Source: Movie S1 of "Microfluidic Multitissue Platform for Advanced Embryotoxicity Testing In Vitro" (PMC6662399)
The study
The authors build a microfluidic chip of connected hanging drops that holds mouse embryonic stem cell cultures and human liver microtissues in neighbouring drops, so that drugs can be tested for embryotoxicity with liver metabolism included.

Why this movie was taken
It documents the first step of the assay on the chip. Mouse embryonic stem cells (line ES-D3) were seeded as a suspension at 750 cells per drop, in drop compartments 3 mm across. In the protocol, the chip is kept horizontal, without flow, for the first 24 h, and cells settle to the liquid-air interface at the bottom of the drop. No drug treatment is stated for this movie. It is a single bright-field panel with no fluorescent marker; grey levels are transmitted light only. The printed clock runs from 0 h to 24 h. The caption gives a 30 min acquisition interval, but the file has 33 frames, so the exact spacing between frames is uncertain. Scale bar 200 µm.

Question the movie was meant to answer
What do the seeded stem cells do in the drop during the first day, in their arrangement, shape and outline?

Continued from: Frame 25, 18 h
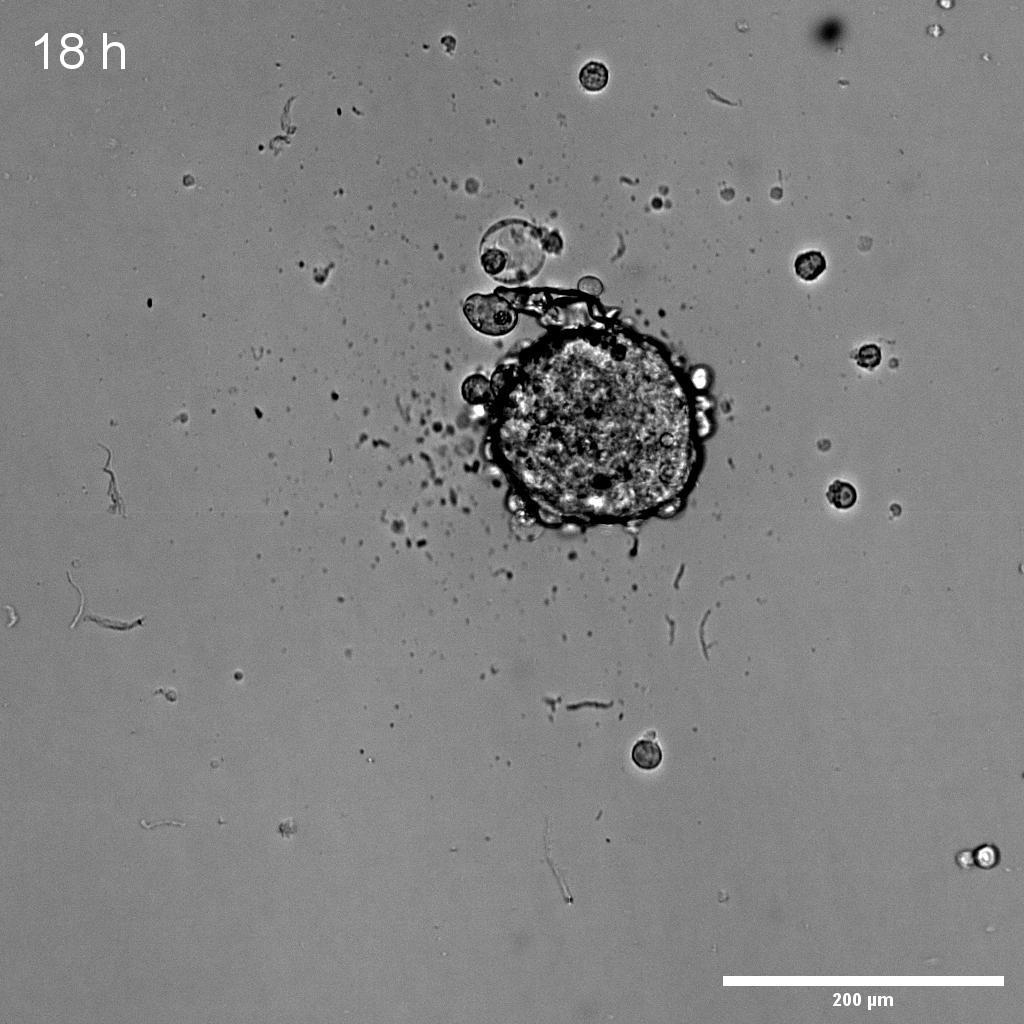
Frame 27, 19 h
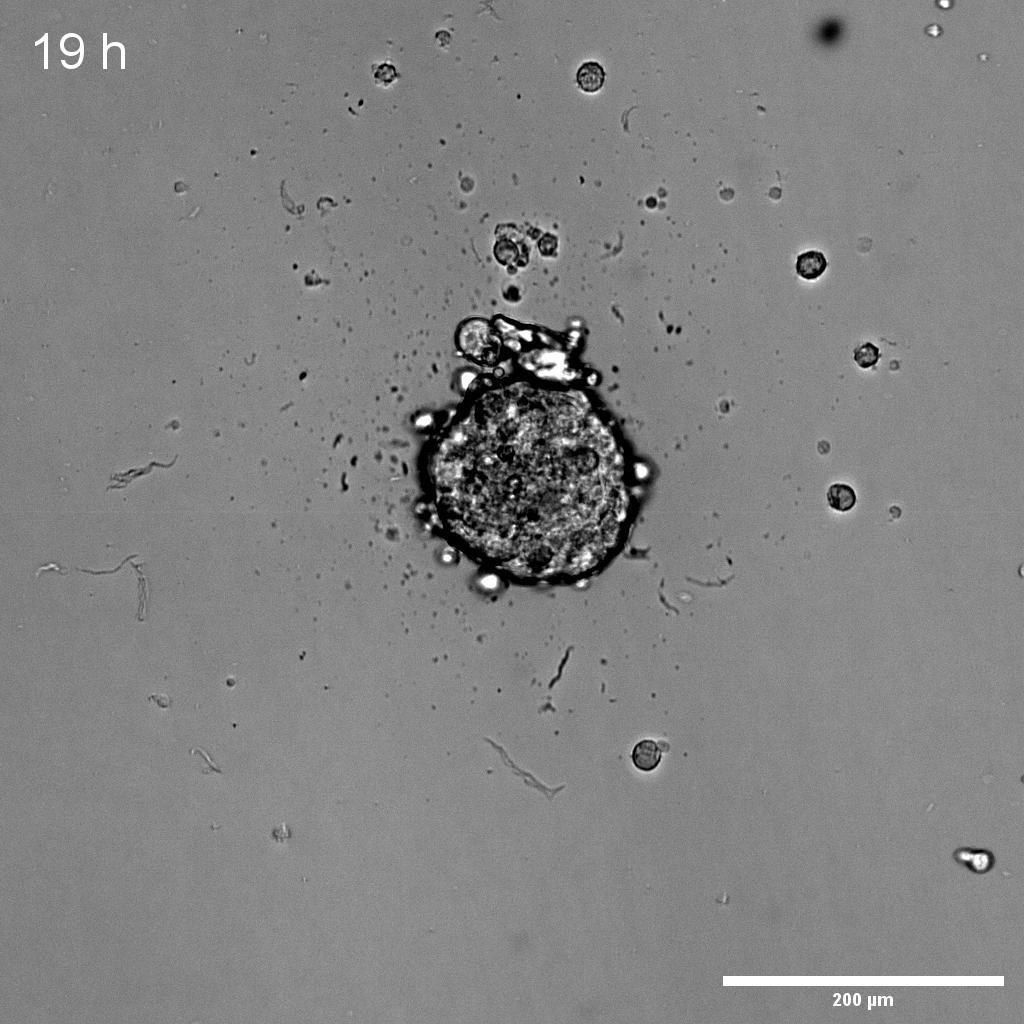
The embryoid body now moves as one unit: its main mass shifts about 60 µm, nearly all of it late in the interval, while nearby isolated cells stay put. The fragment and the vacuolated cell beside it move in the same general direction but only about 30 µm, so the body also turns relative to them and probably rolls or pivots on a loose attachment. Gravity or local fluid motion could drive that; drifting debris strands support some flow. Contacts hold the tissue together throughout. Its mean diameter rises another 2-3%, which alone is within what tilt and focus could produce but continues the slow increase since 15 h.

The recently docked doublet first sits closer against the flank, then is no longer distinct, which could mean incorporation or rotation out of view. Round bodies remain on the surface.

The ballooned clump collapses early, leaving compact cell-like bodies and ragged remnants. This supports a fluid-filled, degenerating structure whose wall failed, probably after osmotic swelling. The vacuolated neighbour has rounded and stays pressed against the fragment, still visibly separate from the tissue.

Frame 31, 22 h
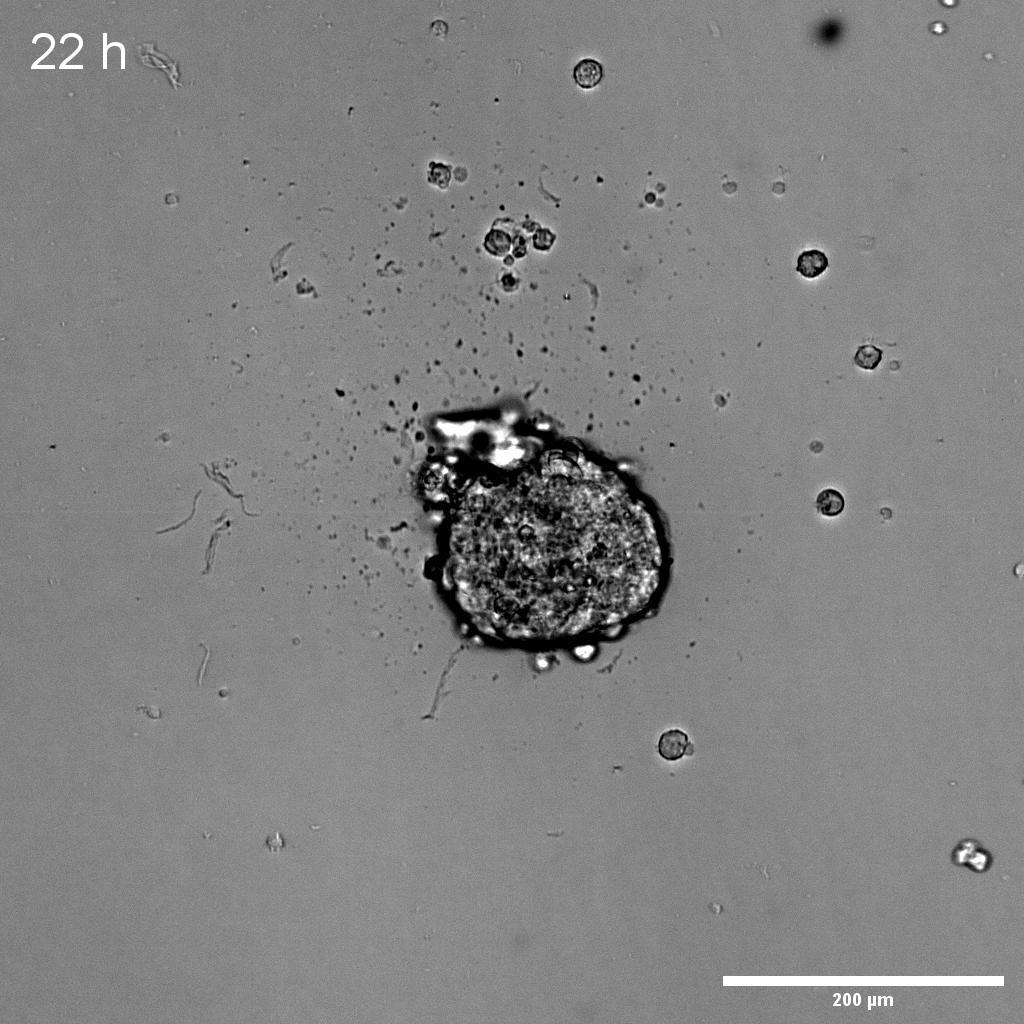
The embryoid body is now rotating as a cohesive tissue, first one way by about 20° and then, by 21 h, about 55° back the other way. The attached fragment, its cell-like neighbour and several round surface bodies keep their relative positions during the large turn, so most of the visible movement is whole-body rotation rather than cell rearrangement. The fragment travels with the tissue. Fluid motion or rolling on the drop floor probably drives this; drifting strands fit weak flow, although most isolated cells barely move.

The body widens to about 165 µm, and its mean diameter is roughly 5% larger than at 19 h. Turning within the plane cannot enlarge the mean outline, and the increase continues a slow trend already present before the large turn. Proliferation is therefore a plausible contributor, although tipping out of the plane or flattening on the drop floor could add to it.

The vacuolated neighbour becomes smaller and less smooth, but still stands out against the rim as a separate body, so degeneration and a change of focus both remain possible. A ragged isolated cell has probably drifted about 80 µm inward late on, but remains separate.

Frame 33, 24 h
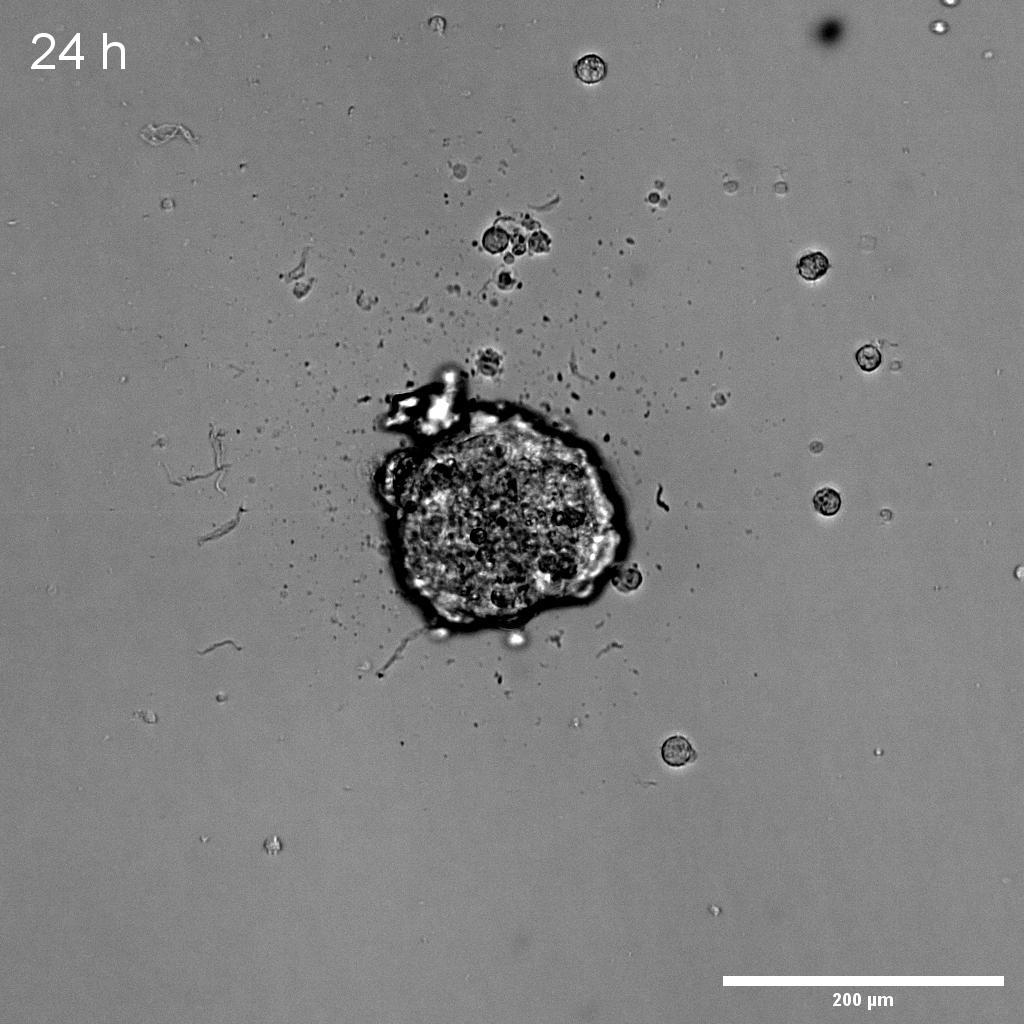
The stem cells end the first day as one compact, near-round embryoid body about 160-165 µm across. Little further growth or rounding shows since 22 h, but its mean diameter is about 15% larger than at 15 h. If the body stayed spherical, that is about half again the volume, which division could supply: mouse ES cells in serum medium have a reported cell cycle of 11-14 h (PMC6541595). Flattening could also contribute. The body shifts about 35 µm with its fragment, turning little; intact contacts carry it as a unit, probably by weak fluid motion or settling. Dark, round bodies about 10-15 µm across stand out more within it; they could be dying, dividing or surface cells, or a change in focus.

Recruitment is sporadic. A remote doublet that had stayed almost in place for some 20 h probably travels about 320 µm in 1.5 h along a nearly straight path, and a similar small cell group now touches the flank, not yet spread onto it. On the way its contrast changes from bright to dark, as if it crossed the focal plane, so it probably slid down the curved interface. The ragged isolated cell has apparently moved about 130 µm inward, mostly by 23 h, but remains separate. Other isolated bodies hardly move.

The vacuolated neighbour again looks rounded, its rim continuous with the body's; fusion or overlap is possible.

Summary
Mouse embryonic stem cells in the drop rest on a liquid-air interface with no solid surface to grip, so their cohesion comes from contacts with each other. In other work, E-cadherin is the main mediator of such aggregation and compaction (PMC7599659), and cortical actomyosin tension shapes the contacts; neither is labelled here. At 0 h the cells already form a loose, branched network about 400 µm across, covering roughly 94,000 µm². From 0 to 6 h the network folds as flexible arms, unevenly and with a partial unfolding near 6 h, while most cells stay round; the covered area about halves. Gravity, drift and cell tension probably all contribute. From 7 to 9 h arms retract, openings close and small clumps merge into smooth-edged domains. By 12 h these have fused into one body of about 140 by 160 µm, and rounding is nearly complete by 13-15 h. The body then moves and turns as a unit and slowly enlarges, to about 160-165 µm by 22-24 h. Its mean diameter rises about 15% from 15 to 24 h, across turns in both directions. Proliferation could supply this, since mouse ES cells in serum cycle in 11-14 h (PMC6541595), but flattening or tipping is not excluded. The resulting embryoid body is the usual starting point for differentiation.

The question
The cells assemble from an open network of chains into a single compact, near-round embryoid body. Their arrangement changes from branched mesh (0-3 h) to lumpy, armed aggregate (6 h) to one tissue (12 h onward). Their shape changes from separately outlined round cells to a mass with few distinct internal borders. The outline changes from ragged and branched to nearly circular by 15 h, slightly uneven at 24 h. The movie answers this clearly for this one drop; the 0, 6, 15 and 24 h frames show it best. It answers only partly for thickness, proliferation and death, and not for mechanism or reproducibility between drops.

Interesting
1. Compaction appears locally first: smooth clumps about 35-45 µm across (4-5 h) precede two domains of 65-70 µm (9 h) and fusion (12 h). Isolated pairs do the same alone: one goes from about 27 by 14 µm to a 20 µm sphere by 12 h and stays nearly round, another draws together between 3 and 4 h. Two cells may therefore be enough for compaction, with tissue-scale surface tension acting later. Confidence is moderate, since focus and orientation alter outlines. Image labelled E-cadherin and membranes in 3D, with and without myosin inhibition, in pairs and in aggregates.

2. Several single cells and compacted pairs stay outside for the whole day, while two other doublets travel 250-320 µm and reach the body. Being a pair is therefore not enough to be recruited. One recruit sat almost still for some 20 h, then crossed in 1.5 h while its contrast changed as if it crossed the focal plane, so height on the curved interface or a brief local flow may decide. The pattern is fairly clear, its cause uncertain. Track tracer beads in 3D with a viability dye.

3. A detached clump swells to nearly 50 µm by 18 h, then collapses by about 19 h, leaving compact cell-like bodies still outside at 24 h. Osmotic swelling during degeneration is likely, but a fluid-filled cyst is possible. The swelling is clear, its identity unknown. Test with propidium iodide, a caspase reporter and altered osmolarity.

